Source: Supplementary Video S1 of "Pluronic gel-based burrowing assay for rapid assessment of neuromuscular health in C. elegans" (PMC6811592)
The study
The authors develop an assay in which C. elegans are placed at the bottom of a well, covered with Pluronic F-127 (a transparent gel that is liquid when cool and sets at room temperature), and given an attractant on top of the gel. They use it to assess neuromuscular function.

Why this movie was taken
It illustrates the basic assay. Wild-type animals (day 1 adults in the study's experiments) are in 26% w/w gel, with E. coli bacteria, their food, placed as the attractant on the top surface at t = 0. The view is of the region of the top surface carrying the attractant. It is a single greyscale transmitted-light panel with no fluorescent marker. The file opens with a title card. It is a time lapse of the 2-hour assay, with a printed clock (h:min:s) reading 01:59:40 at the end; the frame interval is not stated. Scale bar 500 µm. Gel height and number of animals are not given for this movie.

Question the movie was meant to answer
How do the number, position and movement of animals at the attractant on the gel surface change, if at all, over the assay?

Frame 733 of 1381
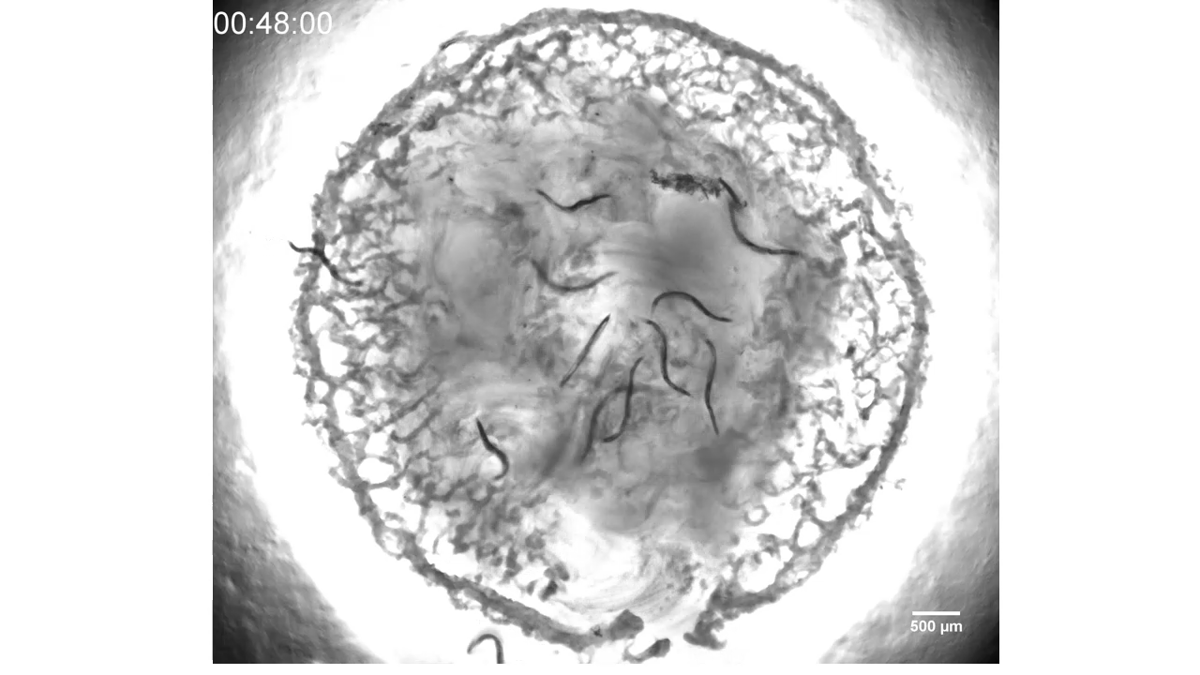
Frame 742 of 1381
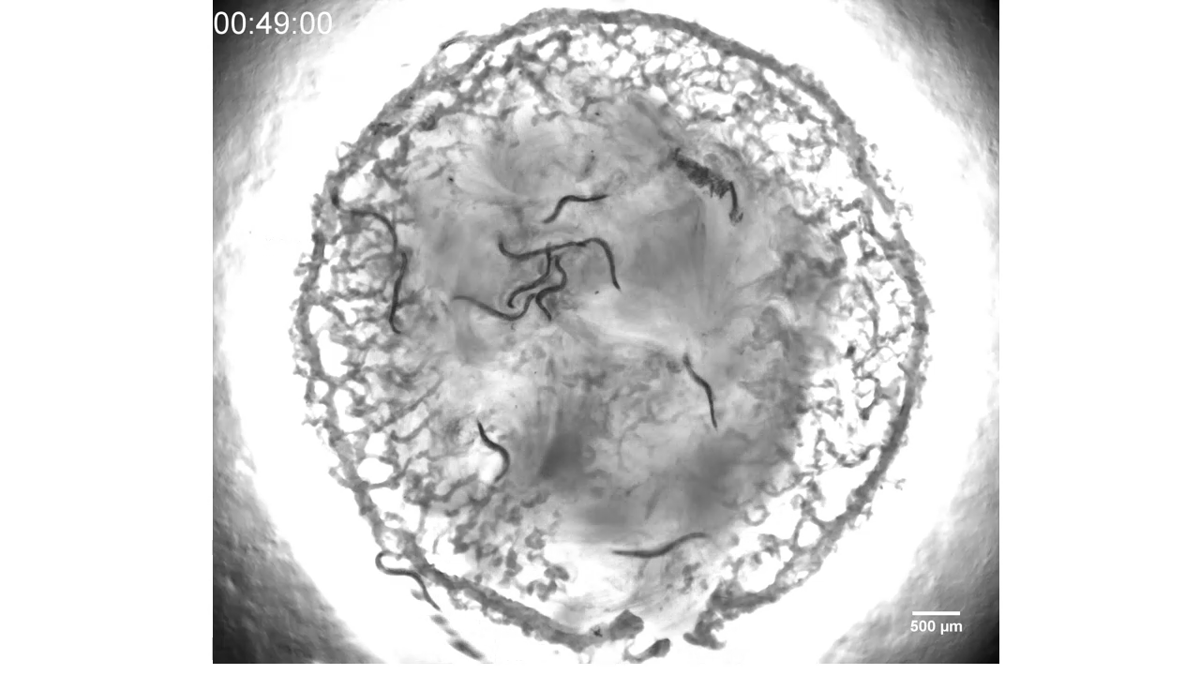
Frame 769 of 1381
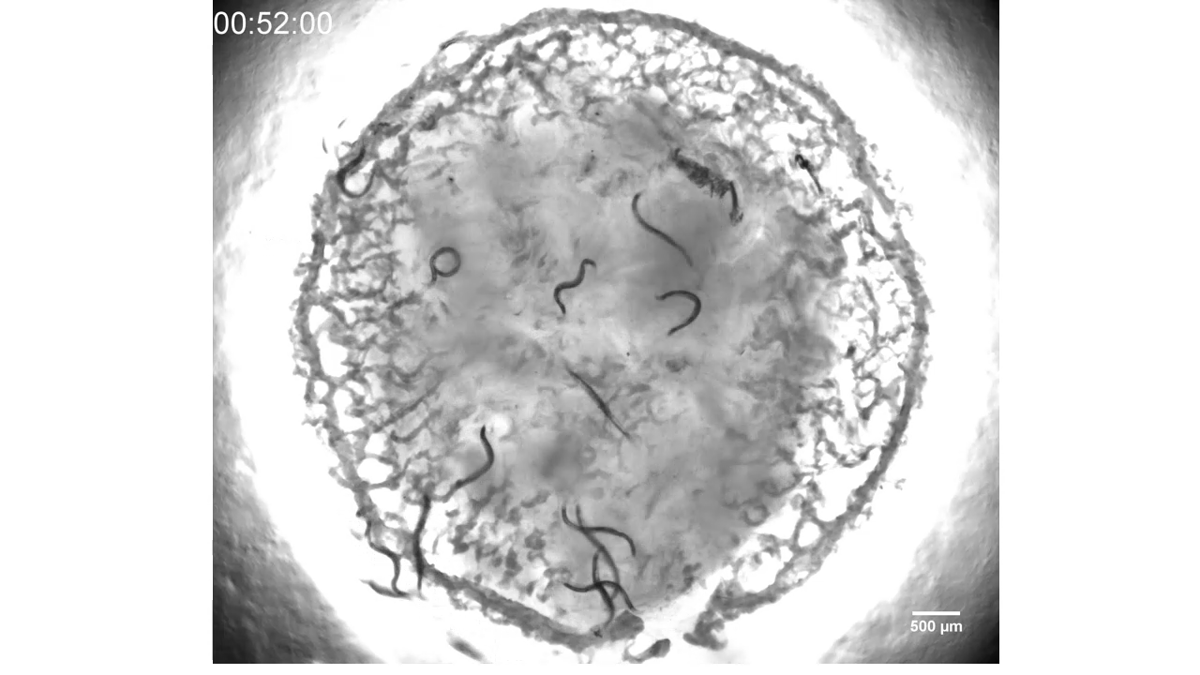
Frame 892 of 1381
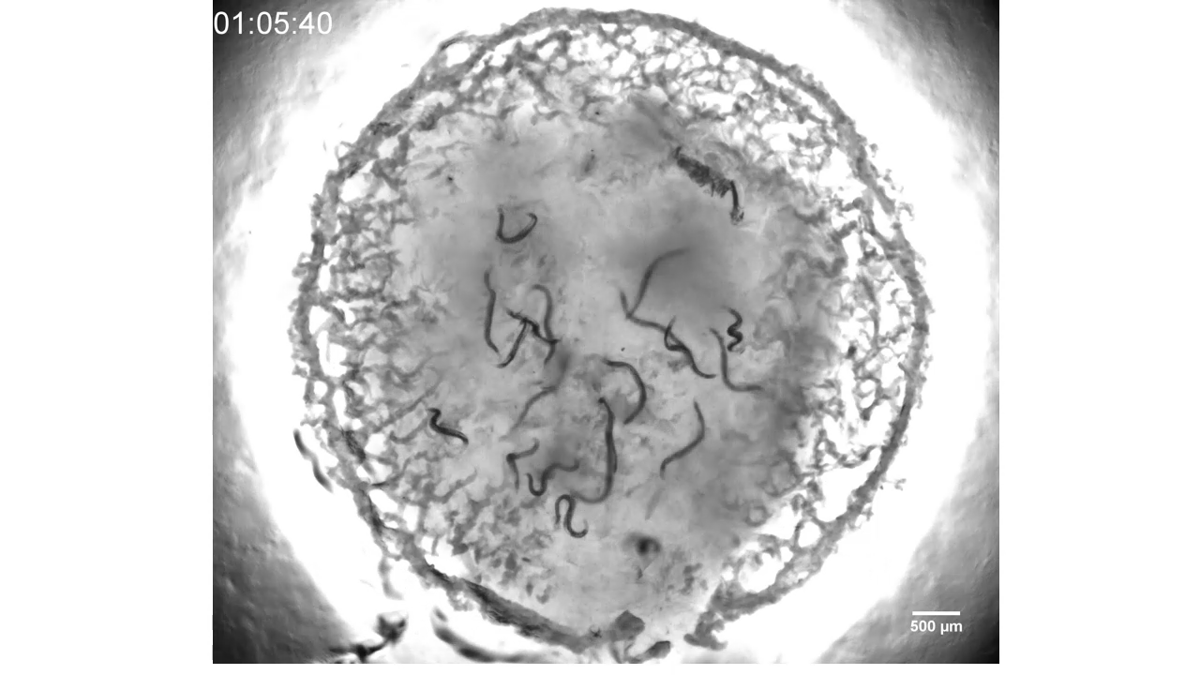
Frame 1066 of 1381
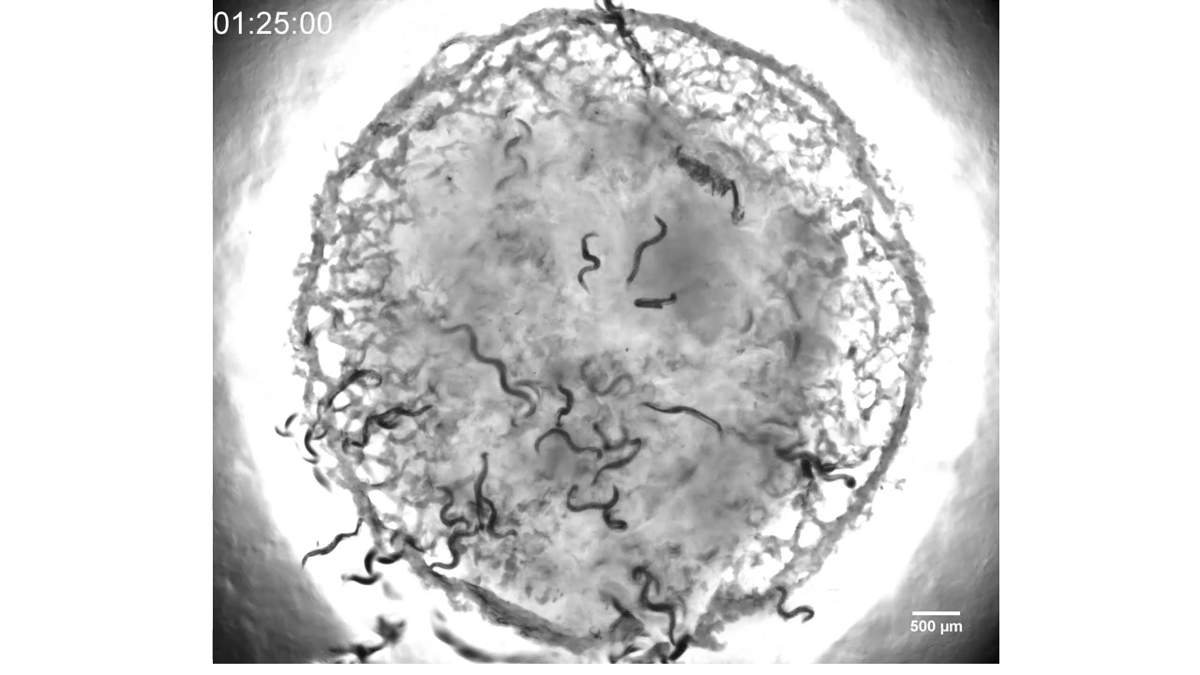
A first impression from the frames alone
Worms shift from long, shallow bends to tight S-shaped bends, suggesting the fluidised layer firms up again. Seen: at 48:00–52:00 most bodies in the centre are long, gentle arcs or nearly straight, and bacterial swirls are broad. From about 1:11:40, and clearly by 1:51:00–1:59:40, many bodies carry tighter, more numerous bends, swirls are gone, and furrows persist inside the lower food zone. Established: C. elegans uses longer-wavelength, shallower waves in fluid and shorter, more curved waves in resistive media. Inference: the layer may be fluid only briefly (about 36–60 min) and then stiffen as water is lost or Pluronic mixes into it. The notes describe only progressive softening. Fatigue, feeding state or a change in depth could also alter gait.

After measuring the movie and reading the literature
Worms on food switch from swimming-like to crawling-like shapes
In one filmed well, worms on a bacterial drop go, around the one-hour mark, from mostly long, gently curved swimming-like shapes to mostly short-waved, tightly bent crawling-like shapes, shortly after the churned food stops flowing; why this happens was not tested.

What cannot be settled comes first: this is one well, animals are not tracked individually, and there is no rheology, depth or humidity control. The shape change is seen; its cause is not tested.

When the first worms reach the bacterial drop they churn it into broad swirls, and most bodies are long arcs or nearly straight. Later, most worms in the same place are S-shaped. Outlines with a wavelength below 0.9 body length make up 85 of 291 at 36-60 min, 121 of 208 at 60-70 and 700 of 969 afterwards. Median wavelength falls from about 1.25 to 0.7 body lengths, and curvature rises from about 2.9 to 6.9 rad/mm. The shift holds in full-length worms, in the sharpest worms and in the centre and upper zone. It is a majority shift: 194 of 969 late outlines are still long-waved. Most of it occurs at 58-70 min, earlier than first listed.

It is established that C. elegans uses waves longer than its body in thin fluid and shorter than its body on firm substrate. The movie adds an order of events. Food a short way from worms is still displaced at 48-54 min (20-s correlation 0.76) but nearly still at 54-60 (0.95), while median shape is still gentle. Slower worms do not explain this: next to fast-moving worms the correlation also climbs, from 0.79 (n=10) to 0.97 (n=15) and 0.98 (n=36), and fast worms tighten too. A dark clump stays put from about 50 min. This fits rising resistance around the animals, at about 60%.

It does not show that the food layer firmed up, which I put at about 25%. Tight and gentle worms lie close together in 19 of 30 frames at 60-70 min. Food over whole zones does not become steadily more persistent, and remains disturbed right beside worms. Liquid could have thinned to a film over gel, or worms could have moved to the drop-gel boundary; the paper reports worms burrowing back into thin gel. Homogenised food is a weak tracer and the clump may be lodged at the rim. Feeding state may contribute to the slowing from 0.92 to 0.31 mm/min.

The paper counts arrivals (Figs 1-3), gel layers (Fig 5) and motion in gel without food (Fig 4); I found no report of posture on the food. Nearest opened paper is PMC4277086; what remains new is a spontaneous, timed case in this assay. Beads, a z-stack, tracked animals and a sealed well would decide it.

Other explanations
1. Depth or compartment: later worms ride the drop-gel boundary or are partly in gel. For: mixed shapes side by side, end-on dark bodies and tracks below the food, apparent length falling from about 94 to 80 px, compatible with tilt. Against: sharpness and width unchanged, full-length worms shift equally. Test needed: z-stack; cannot be run. About 30% as sole cause; overlaps with the leading explanation because it too means higher resistance.
2. Feeding or arousal state. For: displacement falls threefold, some worms hold a posture for a minute. Against: fast-moving worms also tighten (rms about 3 to 5-6), and curvature is only weakly tied to displacement within a bin (rho -0.20 to 0.23). Test needed: same animal through time, frequency at higher frame rate; cannot be run. About 15% as main cause; likely contributor to slowing.
3. Crowding or turnover of individuals. For: animals accumulate; identities untracked. Against: moving-mask area is flat at 0.14-0.18 over 56-76 min, though this mask also counts moving texture. About 10%.
4. Fatigue: not separable here. About 5%.
5. Measurement artefact: matched-length, sharp-only and regional checks speak against it. About 3%. Percentages overlap.

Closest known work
Nearest opened: PMC4277086 (keyword passages). Same: wavelength shortens as external resistance rises, with gradual change reported by work it cites (Fang-Yen 2010, Berri 2009). Differs: media are set by the experimenter. Left as new: a spontaneous, timed shift of this kind on the food drop of the Pluronic assay, in one well.
PMC9637769 (keyword passages): worms crossing from thick to thin dextran change undulation within about a minute. Same: adaptation to load; differs: imposed boundary, opposite direction.
PMC8362255 (keyword passages): same assay and attractant, arrival counts only in the passages read.
PMC2714959 (Berri) and PMC2996704 (Fang-Yen): tried, not in the collection, not read.
PMC10939432, PMC2430527: search hits only, not opened.

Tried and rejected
First segmentation gave no output and was rewritten. The gel reference from Video S2 failed: outlines caught only part of the worm, lengths 181-623 px, so its wavelengths are unused. Worms on bare gel outside the food were few early and mis-segmented, so the off-food control is missing. Clump template scores before about 50 min are 0.31-0.58, so the montage is used there. Undulation frequency cannot be read at 20 s per image. Centre texture at 30-42 min uses only 13-23% of pixels. Whole-region texture persistence does not rise steadily: centre 20-s correlation 0.88 at 54-60, 0.81 at 66-72, 0.96 at 90-110, and 5-min correlation 0.71, 0.61, 0.58-0.71; this goes against a simple steady stiffening. Near worms (3-12 px) food is still disturbed, 0.86-0.87 at 54-72 min. A speed-matched test was added: supports the texture stop; wavelength in its small bins is noisy.

